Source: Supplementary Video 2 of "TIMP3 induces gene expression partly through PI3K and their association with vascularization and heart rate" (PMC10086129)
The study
The authors treat cultured neonatal rat ventricular myocytes (heart muscle cells from 1-3 day old Sprague-Dawley rats) with recombinant TIMP3 (rTIMP3), a tissue inhibitor of metalloproteinases, and examine gene expression and possible cardiovascular functions.

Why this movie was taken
It is the representative recording of contraction in the rTIMP3 group; Supplementary Video 1 is the untreated control. Myocytes were kept without serum for 24 h, then given rTIMP3 (100 ng/ml) for 48 h before recording on an Olympus IX73 microscope. Single panel, transmitted light; no fluorescent marker is described. The authors counted deflections per minute as the contraction rate. Frame interval, real duration and scale are not stated, and no clock or scale bar is visible in the two frames checked. The file has 1502 frames.

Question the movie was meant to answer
Do myocytes treated with rTIMP3 contract, and at what rate?

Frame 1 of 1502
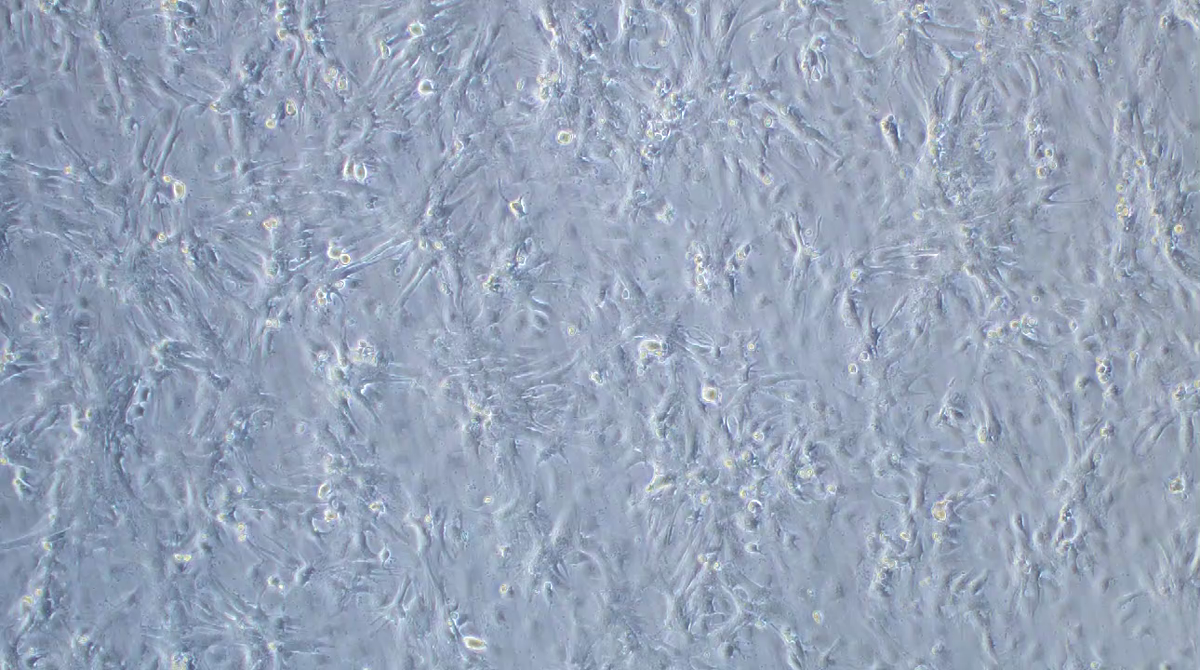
Neonatal rat ventricular myocytes have re-formed a connected heart-muscle sheet here: spindle-shaped and spread cells cover nearly all of the dish, and many converge on thicker knots from which elongated cells fan out. Flatter cells between them could be thinly spread myocytes or the fibroblasts that usually persist in such preparations; without a marker I cannot tell. The small, round, refractile bodies on the layer are probably dead or poorly attached cells, plausible after serum withdrawal.

In cultures like this, immature myocytes depolarise spontaneously. Calcium enters through L-type channels and triggers further release from the sarcoplasmic reticulum, the myofibrils shorten, and calcium is then pumped away so the cell relaxes. Gap junctions pass the depolarisation on, so a connected sheet can beat together, and the knots may be where pull on neighbours concentrates.

These cells have had 48 h of rTIMP3, which inhibits matrix metalloproteinases and ADAM sheddases such as ADAM17. It could therefore alter matrix attachment, surface signalling or gene expression, and through these the beat. The movie asks whether the treated cells contract, and how often. The sheet is attached and largely intact, but one still frame cannot show whether it is contracting or at rest; this is the reference position for later displacement.

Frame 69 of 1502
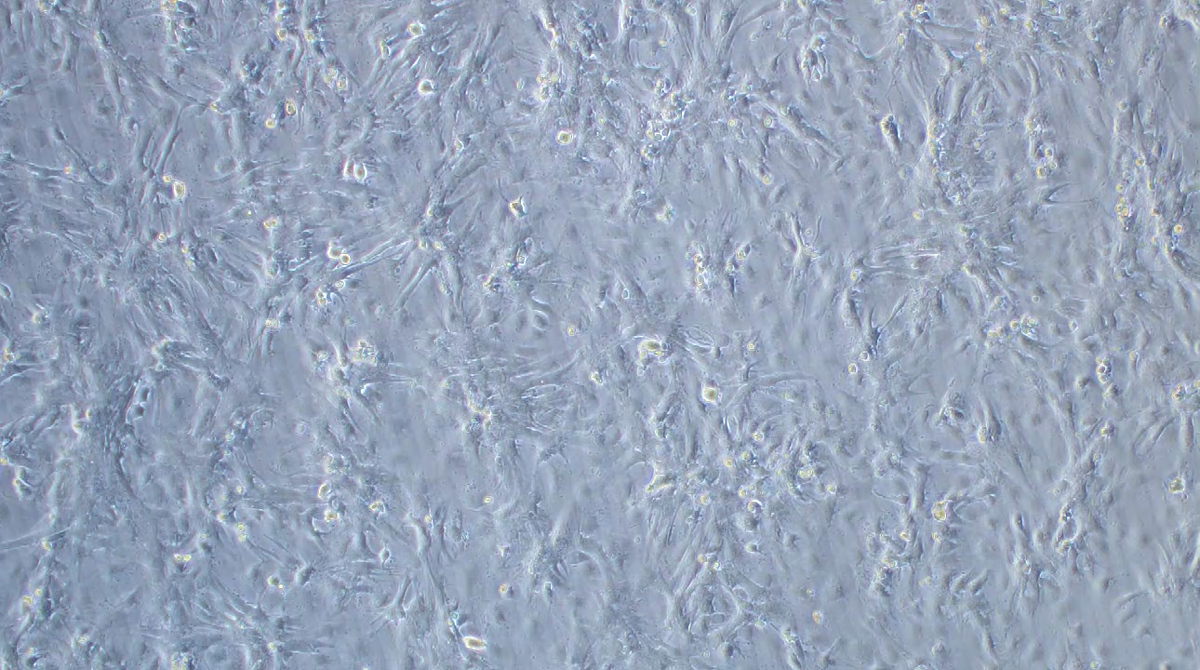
Single myocytes in the sheet are already contracting, each on its own. About a dozen brief local twitches occur in this interval: a cell beside the large rounded body in the crowded cluster shortens around frame 10, the cell carrying rounded bodies at the junction on the star-shaped knot's long strand around frame 22, the knot itself around frame 28 and the arched strand around frame 43. Each draws its surroundings inward over about one cell and then lets them go, leaving the rest of the layer still.

That reversible, inward pull fits myofibrils shortening as cytosolic calcium rises and lengthening as it is cleared. The twitches differ in timing, so excitation is not spreading through the whole sheet, although the cells look connected. Each cell probably follows its own pacemaking current or its own calcium release. The displacements are tiny, only a fraction of a cell width, as expected for cells held by firm attachments. The treated cells do contract, but not together.

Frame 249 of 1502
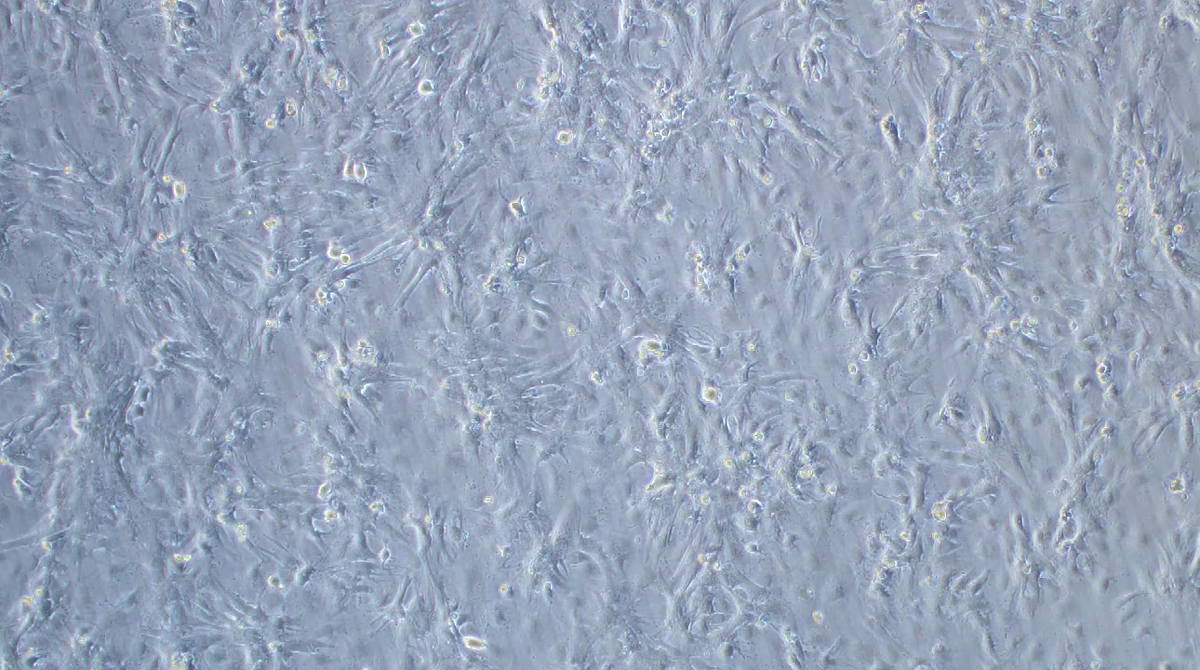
The myocytes keep twitching locally and out of step: about 40 contractions at some 29 places fall in this interval, while most of the layer stays at rest at any moment. The dark-bodied cell among the fanning cells below the parallel pair shortens once, around frame 88. A forked cell at the edge of the crowded cluster shortens around frame 145. The star-shaped knot shortens four times and the arched strand three times.

The cells therefore have different rhythms. The knot contracts roughly every 50 frames and the strand every 50 to 75, whereas others contract only once or twice here. In a well-coupled sheet the fastest cell would usually capture its slower neighbours through gap junctions. Here the fast knot does not, so current passing between these groups is probably too weak to entrain them. Each twitch stays shortened for roughly 20 to 25 frames at half height and then relaxes completely, so calcium removal and elastic recoil are working. There is no single contraction rate for the field.

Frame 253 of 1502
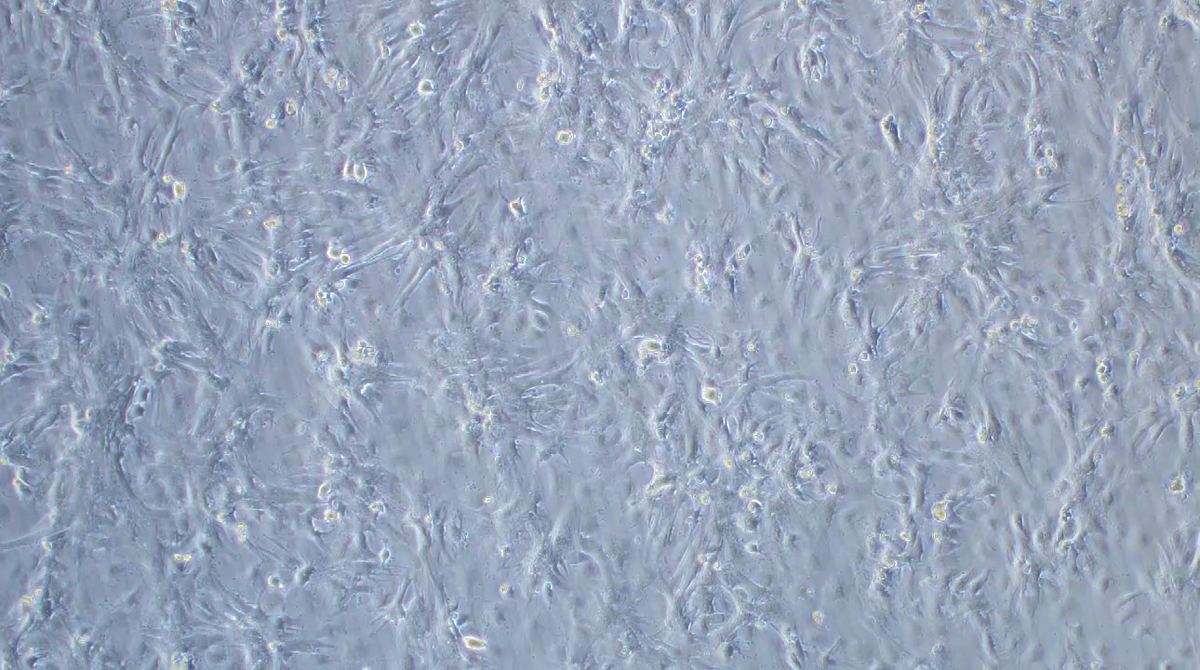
Different myocytes are at different points of their own twitch in this short step. The cell carrying rounded bodies at the junction on the star-shaped knot's long strand is lengthening again after a contraction a few frames earlier. Two other cells, one of them on the flat ground between that junction and the parallel pair, are close to their shortest. The knot itself is starting to pull. The rest of the sheet is at rest.

Catching release, peak and onset together shows that calcium is rising in some cells while it is being pumped away in others nearby. A shared action potential sweeping through gap junctions would have placed them all in nearly the same phase. The softer-to-crisper change in texture occurs over cells and bare areas alike and is an image refresh, so it says nothing about shortening. The step is too brief to time a cycle, but it supports independent, cell-sized beats rather than a quiet sheet.

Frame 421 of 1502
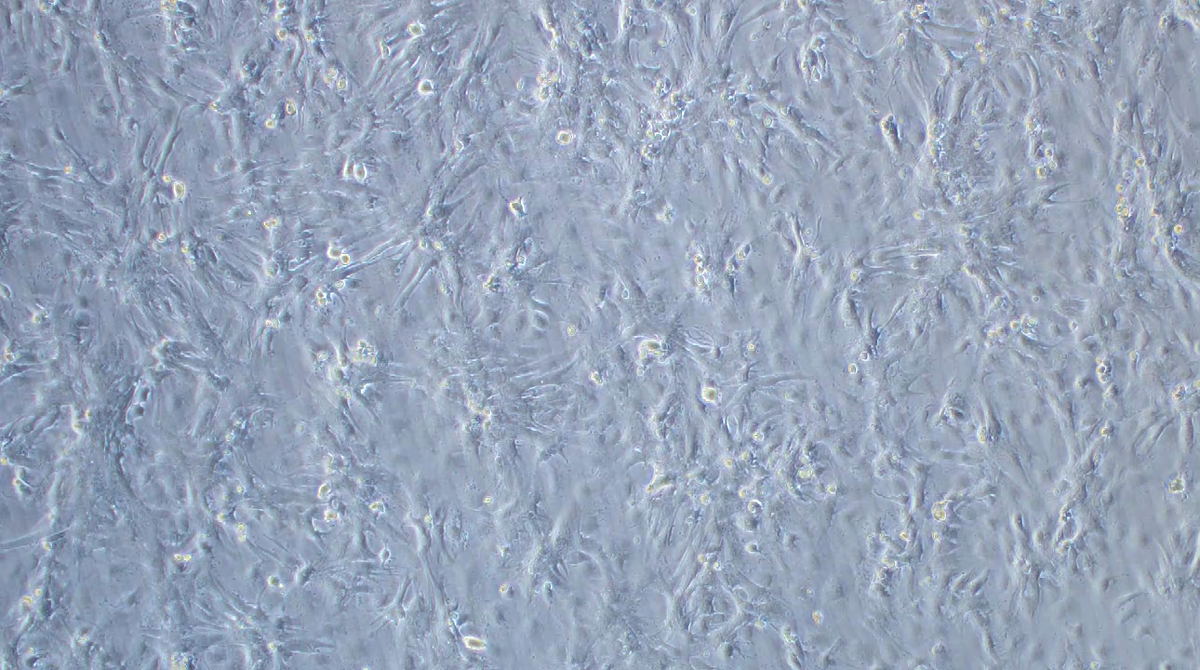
Scattered myocytes go on beating independently: about 40 local contractions occur at some 27 places. The star-shaped knot shortens four times, around frames 256, 304, 346 and 385, and the arched strand twice, around 298 and 358. The cell beside the large rounded body shortens around 268 and 403, close to the interval it has kept before, roughly 135 frames. By the end of the interval the dark-bodied cell below the parallel pair is fully shortened, its bright borders drawn together.

Steady spacing at individual places fits a pacemaker within each cell or small group, whether it is a membrane current or rhythmic calcium release from the sarcoplasmic reticulum; transmitted light cannot tell these apart. The unequal periods argue against one wave serving the whole sheet. The cells return to their resting positions between twitches and keep their attachments, so they show no lasting contracture or detachment. Contraction is clear, but its rate depends on which cell is counted.

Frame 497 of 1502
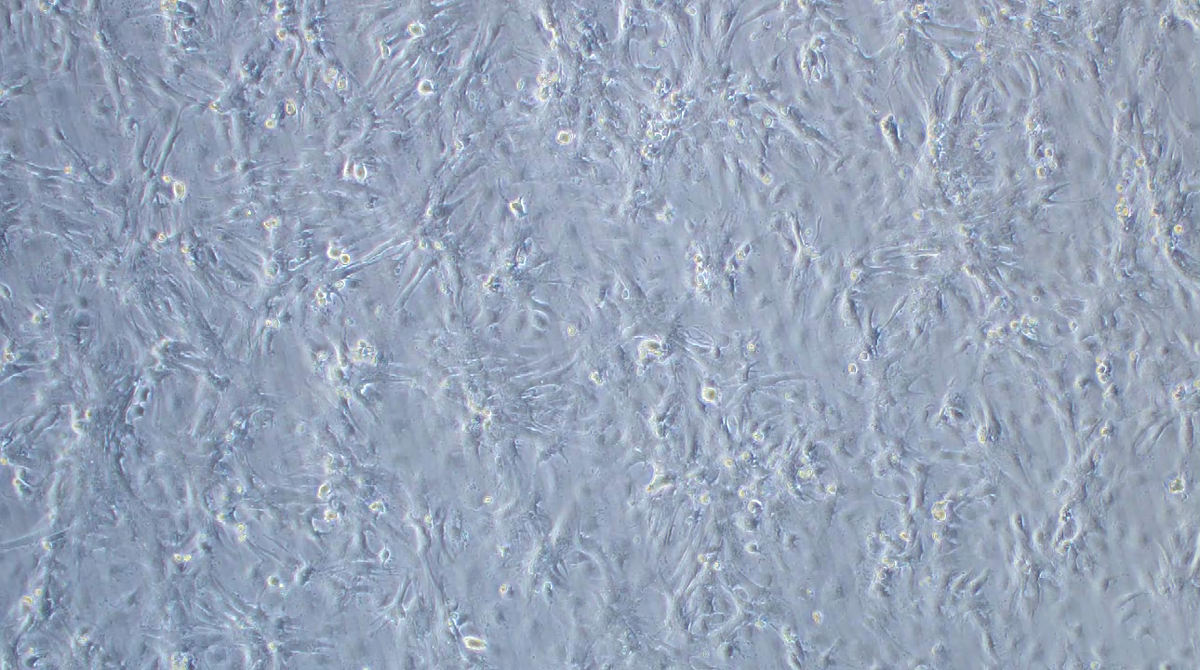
Local twitching continues, with about 17 contractions at 14 places. A cell next to the ring-shaped body shortens around frames 451 and 484, so this neighbourhood is not still, although the pull reaches only about a cell's width. The forked cell at the edge of the crowded cluster gives the strongest contraction, reaching its shortest around frame 484 and already lengthening again at frame 497. The star-shaped knot contracts twice, around frames 433 and 484, and so does the arched strand, around 424 and 481.

Several cells are near their peak around frame 484. With many unequal rhythms running side by side, such a coincidence is expected now and then, so it need not mean that they share an action potential. The forked cell shortens and releases while flat cells around it barely move. Those flat cells may be poorly coupled myocytes or passive fibroblasts that take up the pull; without a marker this stays a guess.

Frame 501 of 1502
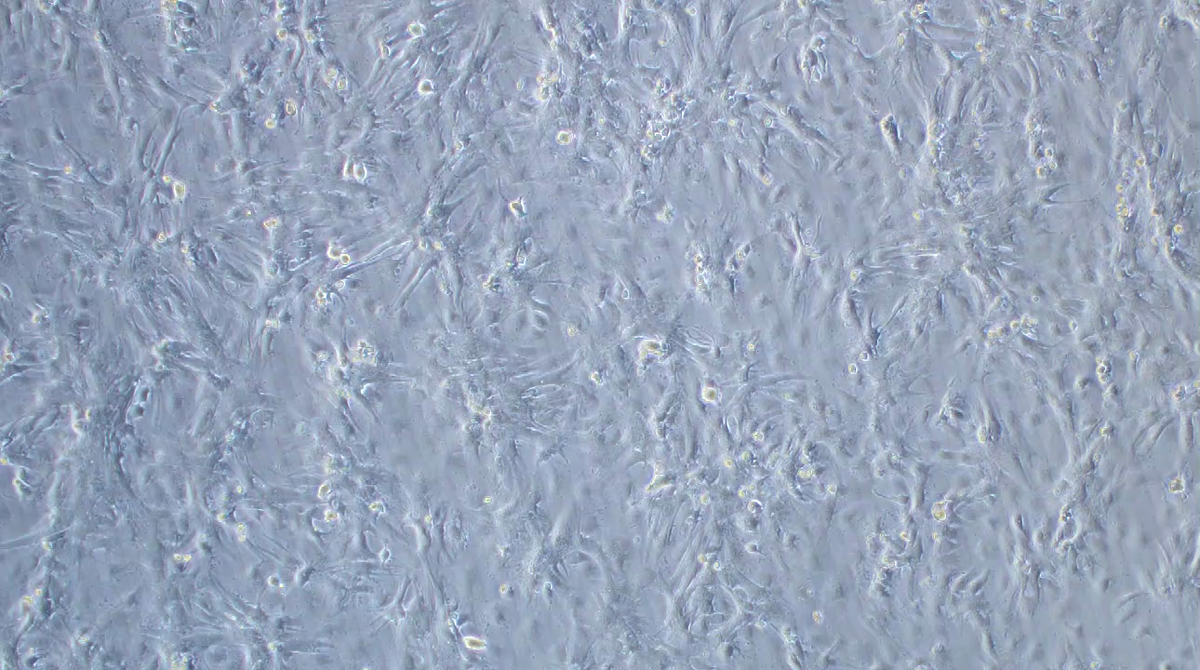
The forked cell at the edge of the crowded cluster is relaxing across this step: it was at its shortest shortly before and is now lengthening back, as it should when calcium is returned to the sarcoplasmic reticulum and cross-bridges detach. Meanwhile a spread cell beyond the parallel pair is held near its peak and another cell near the edge of the field is beginning to shorten. The star-shaped knot is between contractions.

The cells are thus in opposite phases at one moment, which again fits local pacing rather than one sheet-wide beat. Elastic pull from the matrix and from attached neighbours probably helps the forked cell regain its length. The crisper texture that appears over strands and flat areas alike is an image refresh and carries no contraction signal. The step is shorter than one twitch, so it shows a phase of the cycle and gives no rate.

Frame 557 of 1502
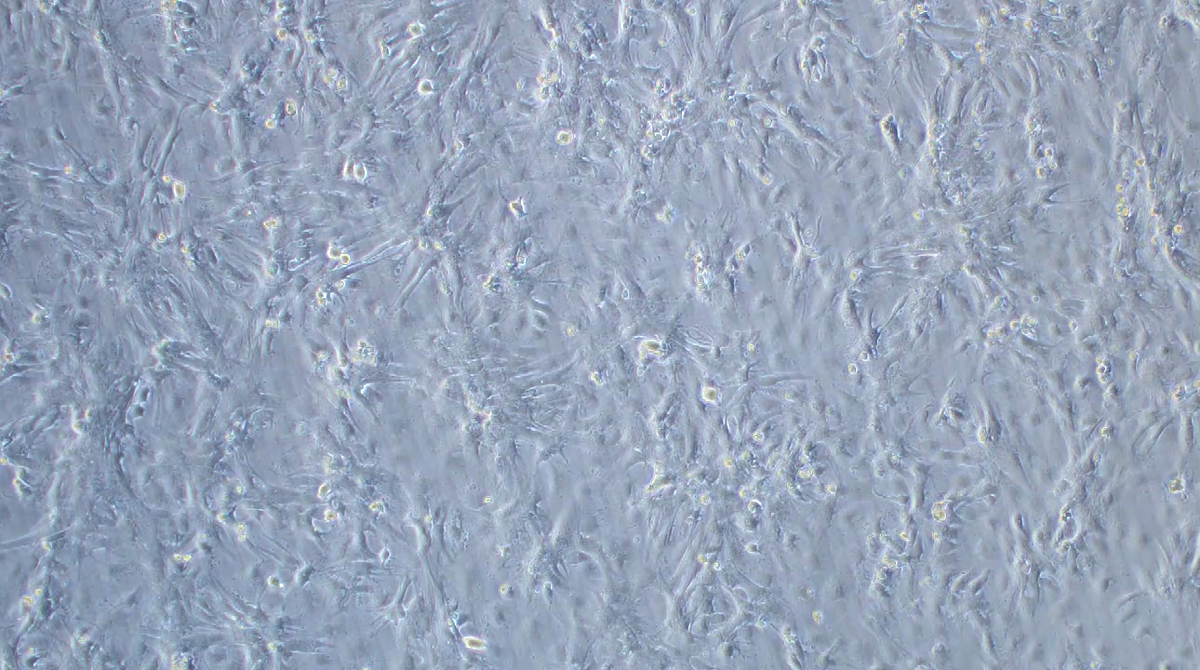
Sixteen places in the sheet each contract once in this interval, at scattered times. The rounded-body junction on the star-shaped knot's long strand and the cell next to the ring-shaped body shorten near the start, around frames 511 to 514. The knot follows around frame 526 and the arched strand around 541. The cell beside the large rounded body contracts around 544, about 140 frames after its previous beat and so on its usual rhythm.

Near neighbours do not follow one another in a consistent order. The strand joining the knot to the junction carries cells that look continuous, but mechanical connection need not mean electrical capture. Independently beating heart cells can synchronise once they touch, within about 90 minutes in paired rat myocytes [PMC517946], so contact alone has not been enough here. Weak gap-junction coupling or intervening passive cells are possible reasons; neither is visible.

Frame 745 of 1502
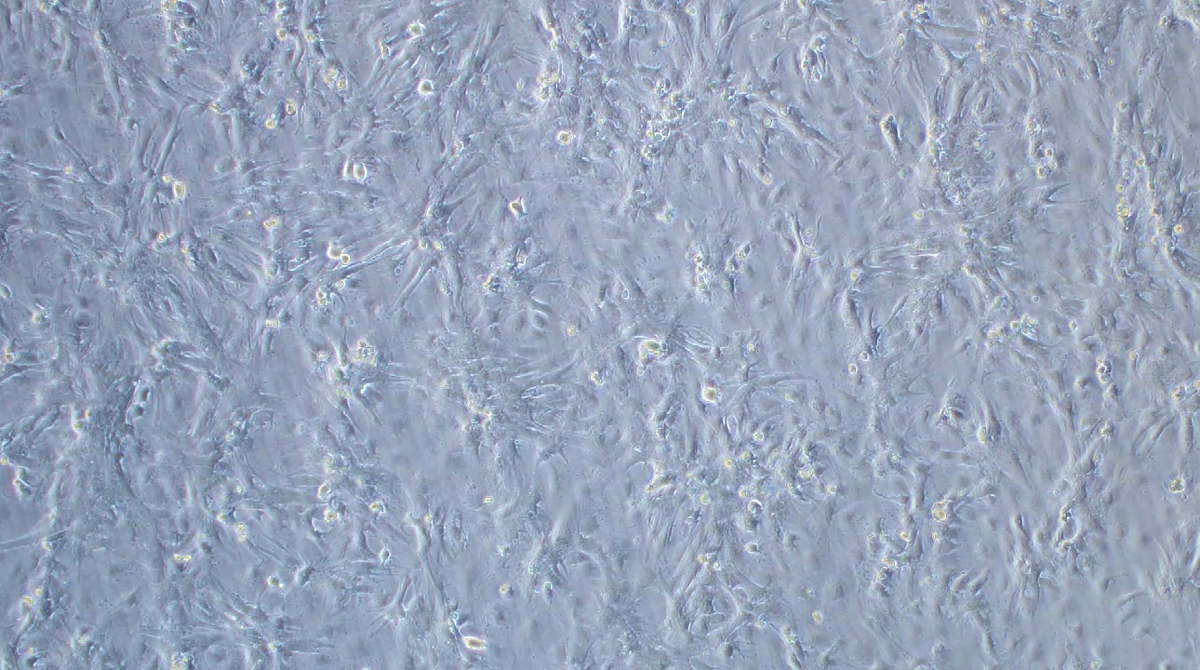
The sheet continues its uncoordinated beating through this longer stretch, with about 40 contractions at some 27 places. The star-shaped knot contracts four times, around frames 568, 616, 661 and 709, almost evenly spaced at just under 50 frames. The arched strand contracts three times, around 610, 664 and 712. The cell next to the ring-shaped body contracts five times, whereas the dark-bodied cell below the parallel pair contracts once, around 589.

The knot and strand come almost together at the last two beats, but over longer stretches their periods differ, so this is probably two rhythms drifting past each other rather than coupling. A fast, regular knot that leaves its slower neighbours alone shows that pacemaking works while conduction away from it is poor. The twitches remain small and reversible, with no creep of the cells that carry them, so attachment and relaxation both appear intact after 48 h of rTIMP3.

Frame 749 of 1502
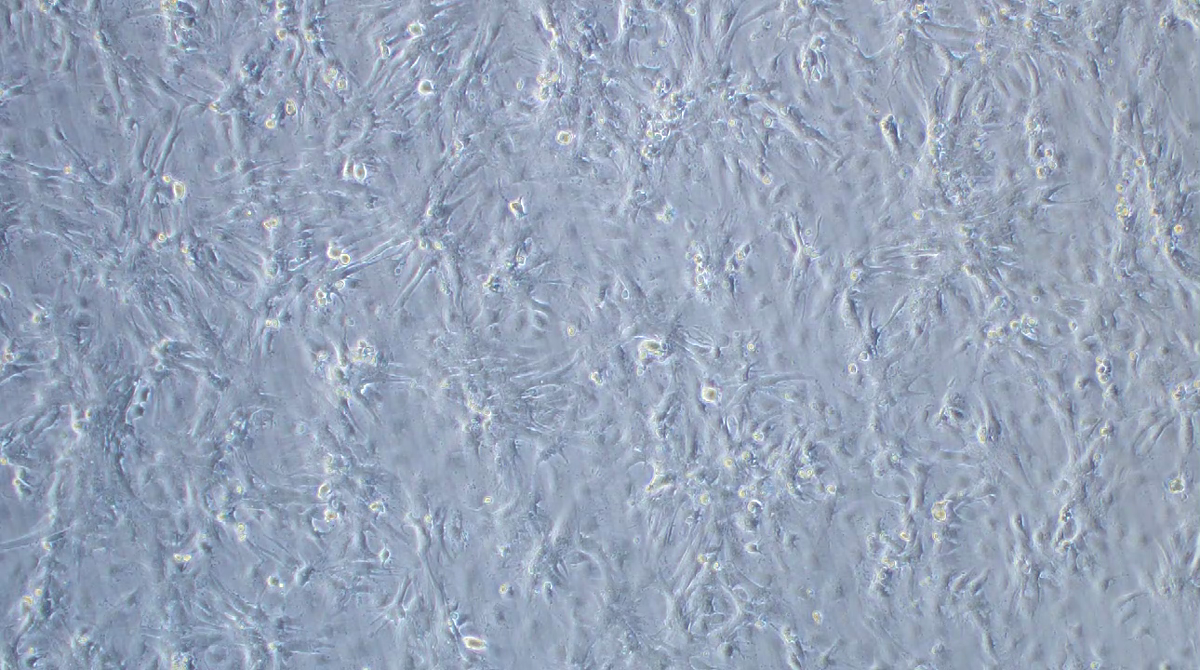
The star-shaped knot is probably just beginning another contraction in this short step, with the long cells at its centre starting to draw inward. Its last beat was about 40 frames earlier, so the timing suits the rhythm it has kept. Two other places are past their peak and releasing: a cell cluster below the dark-centred gaps and a spread cell on flat ground well away from the knot.

The knot's pull is small even at full strength, a fraction of a cell width, because many cells anchored in different directions share it and much of the force is probably held isometrically. The attached rounded bodies and the neighbouring cluster are therefore hardly carried along, and their steady spacing does not mean that the knot is at rest. Onset in one place and release in others again shows that calcium cycles separately in these groups.

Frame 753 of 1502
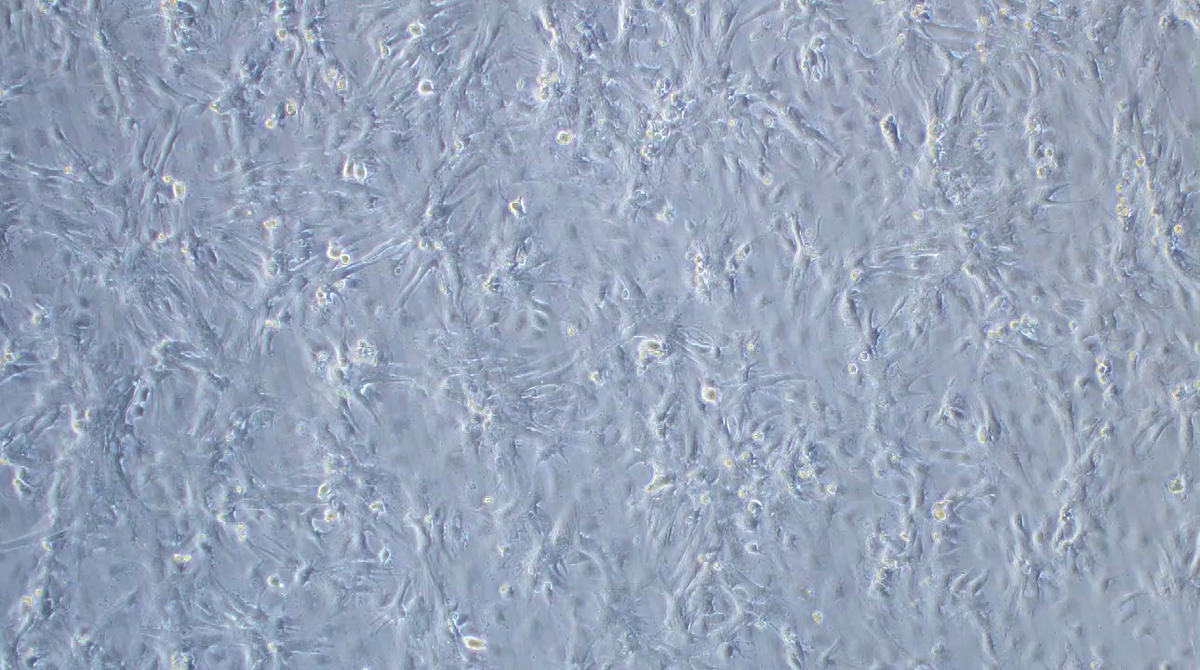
The star-shaped knot completes the inward pull that had just begun and stands near its shortest at the end of this step. The cell next to the ring-shaped body is also shortening, and the dark-bodied cell below the parallel pair has started to. The spread cell that was releasing in the last step has nearly regained its resting length. Other cells, including most of those around the open flat patch, are at rest.

Three groups shortening at once do not make a shared beat, because they lie far apart and keep different periods. They show how little of the sheet is active at one time: usually less than one part in a hundred of the field is moving. Texture and tone also change over flat cells and strands alike, which is an image refresh and should not be taken for contraction. The step is shorter than a twitch and shows phase, not rate.

